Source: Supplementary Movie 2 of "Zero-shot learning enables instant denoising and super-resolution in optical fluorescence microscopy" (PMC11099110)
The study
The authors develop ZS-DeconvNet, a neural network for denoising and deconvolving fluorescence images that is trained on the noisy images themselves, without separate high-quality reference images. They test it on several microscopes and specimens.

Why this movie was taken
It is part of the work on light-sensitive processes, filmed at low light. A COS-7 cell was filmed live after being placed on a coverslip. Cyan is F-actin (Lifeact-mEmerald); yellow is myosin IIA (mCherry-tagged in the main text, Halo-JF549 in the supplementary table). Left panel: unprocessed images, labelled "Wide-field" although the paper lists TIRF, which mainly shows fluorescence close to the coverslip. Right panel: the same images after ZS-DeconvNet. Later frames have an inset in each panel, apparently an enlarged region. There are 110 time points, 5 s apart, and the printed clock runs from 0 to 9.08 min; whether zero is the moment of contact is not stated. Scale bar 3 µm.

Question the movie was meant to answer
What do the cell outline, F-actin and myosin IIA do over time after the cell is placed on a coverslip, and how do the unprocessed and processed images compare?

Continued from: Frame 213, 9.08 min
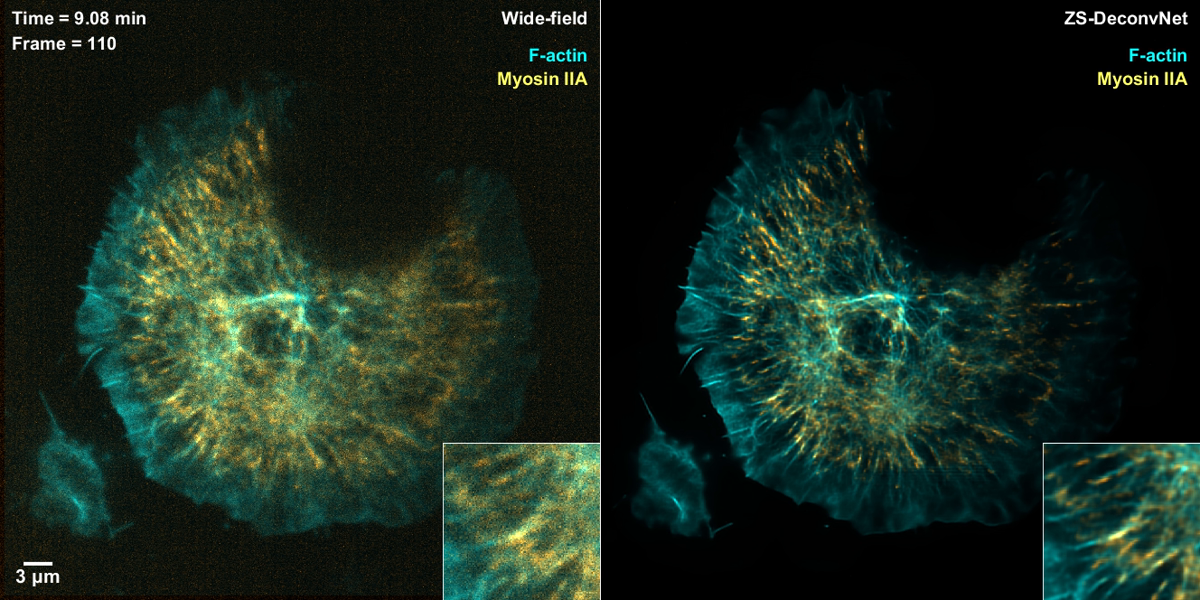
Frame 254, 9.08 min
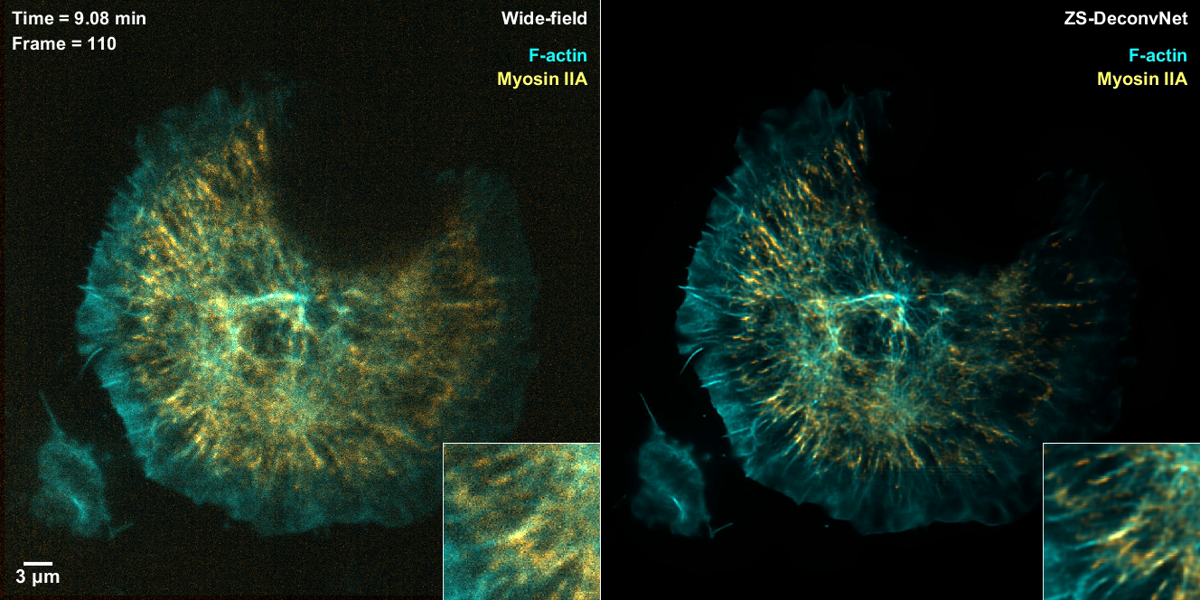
The cell does not change here: the clock stays at 9.08 min while the same moment is shown with different processing, so the end state is a standstill we can check but not a new movement. The F-actin bar, the rounded myosin-poor patch beneath it, the deep gap in the margin and the myosin-poor rim all persist in the unprocessed, Richardson-Lucy and ZS-DeconvNet versions, so these are features of the cell.

Finer myosin IIA organization is less secure. Richardson-Lucy breaks it into grains that could be mistaken for separate filaments, whereas in the ZS-DeconvNet enlargement myosin forms continuous streaks along radial F-actin fibres. The unprocessed enlargement shows the same orientation more faintly, which supports myosin on radial bundles but not the exact length of each stack.

On the dim flank, myosin IIA stands at about 0.7 of the opposite flank in both the unprocessed and Richardson-Lucy images but only about 0.3 after ZS-DeconvNet. Myosin is therefore still present there as faint, diffuse signal, possibly unassembled motor, sparse filaments or signal from above the focal layer, that the processing removes.

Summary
This cell (COS-7 in the paper, U2OS on the movie's title card) spreads by assembling F-actin at its edge, while myosin IIA builds a network, probably contractile, behind it. Branched assembly, adhesion and tension are inferred, since only actin and myosin IIA are labelled. From 0 to 1.83 min the cell widened from about 29 to 44 µm, sealing its basal notch by 0.42 min and its flank gap by about 1.08 min. Edge advance slowed from over 6 to about 2 µm/min. Myosin IIA began as a ring of puncta around the central mesh, then appeared both centrally and farther out, leaving only a myosin-poor rim, about 6 µm wide on the bright flank and 8 µm on the dim one at 3.75 min. By then the rim had broken into lobes, edge advance had averaged only 0.6 µm/min, and myosin formed streaks along radial F-actin fibres. Width then levelled off near 46–48 µm. A sector beside the top lobe faded in place from about 5.0 min, became a gap by 6.00 min and reached about 17 µm wide by 9.08 min, through lifting from the glass, actin disassembly, retraction, or a mixture. Meanwhile central actin condensed into a branched arc (by about 6.5 min), then a dense bar above a rounded myosin-poor patch.

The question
Partly. The movie clearly shows the sequence for one cell: fast smooth spreading (0–1.83 min), lobed slow protrusion with radial myosin IIA (3.75 min), then a standstill with local loss of contact (from about 5 to 9.08 min). Both panels show the same outline, myosin-poor rim, gap and central bar. ZS-DeconvNet separates fibres and streaks that noise and blur merge in the unprocessed images, best seen in the 3.75 and 6.00 min enlargements. Without an independent sharp reference, the finest structures cannot be verified, and processing removes faint signal: at the end, dim-flank myosin is about 0.7 of the opposite flank in the unprocessed image but 0.3 after processing. The movie cannot show causes or whether low light preserved normal behaviour.

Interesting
First, myosin IIA goes from a ring of puncta to radial streaks without clear circumferential arcs. Filaments may build up on bundles anchored at adhesions. The alignment is fairly certain, the mechanism is not; imaging paxillin with myosin, with and without blebbistatin or a ROCK inhibitor, would test it. The cell's identity matters: COS-7 cells lack detectable myosin IIA, express IIB and spread less when given IIA (PMC2797395), so imaging endogenous IIB too would show whether the myosin-poor rim is poor in all myosin II.

Second, one sector loses its contact image while the opposite margin keeps protruding and the overall width holds. The loss is certain; gradual fading in place and a hazy border favour lifting, but disassembly or retraction is not excluded. A membrane marker imaged by TIRF together with confocal or interference reflection would separate these, and myosin inhibition would test for contraction.

Third, scattered central actin knots become an arc and then a bar, while the myosin-poor patch beneath rounds down from about 9 to 6 µm. Myosin may be compacting the network, possibly around the nucleus or a lifted area. The shape change is clear, the cause a guess; a nuclear marker, volumetric imaging and acute myosin inhibition would help.

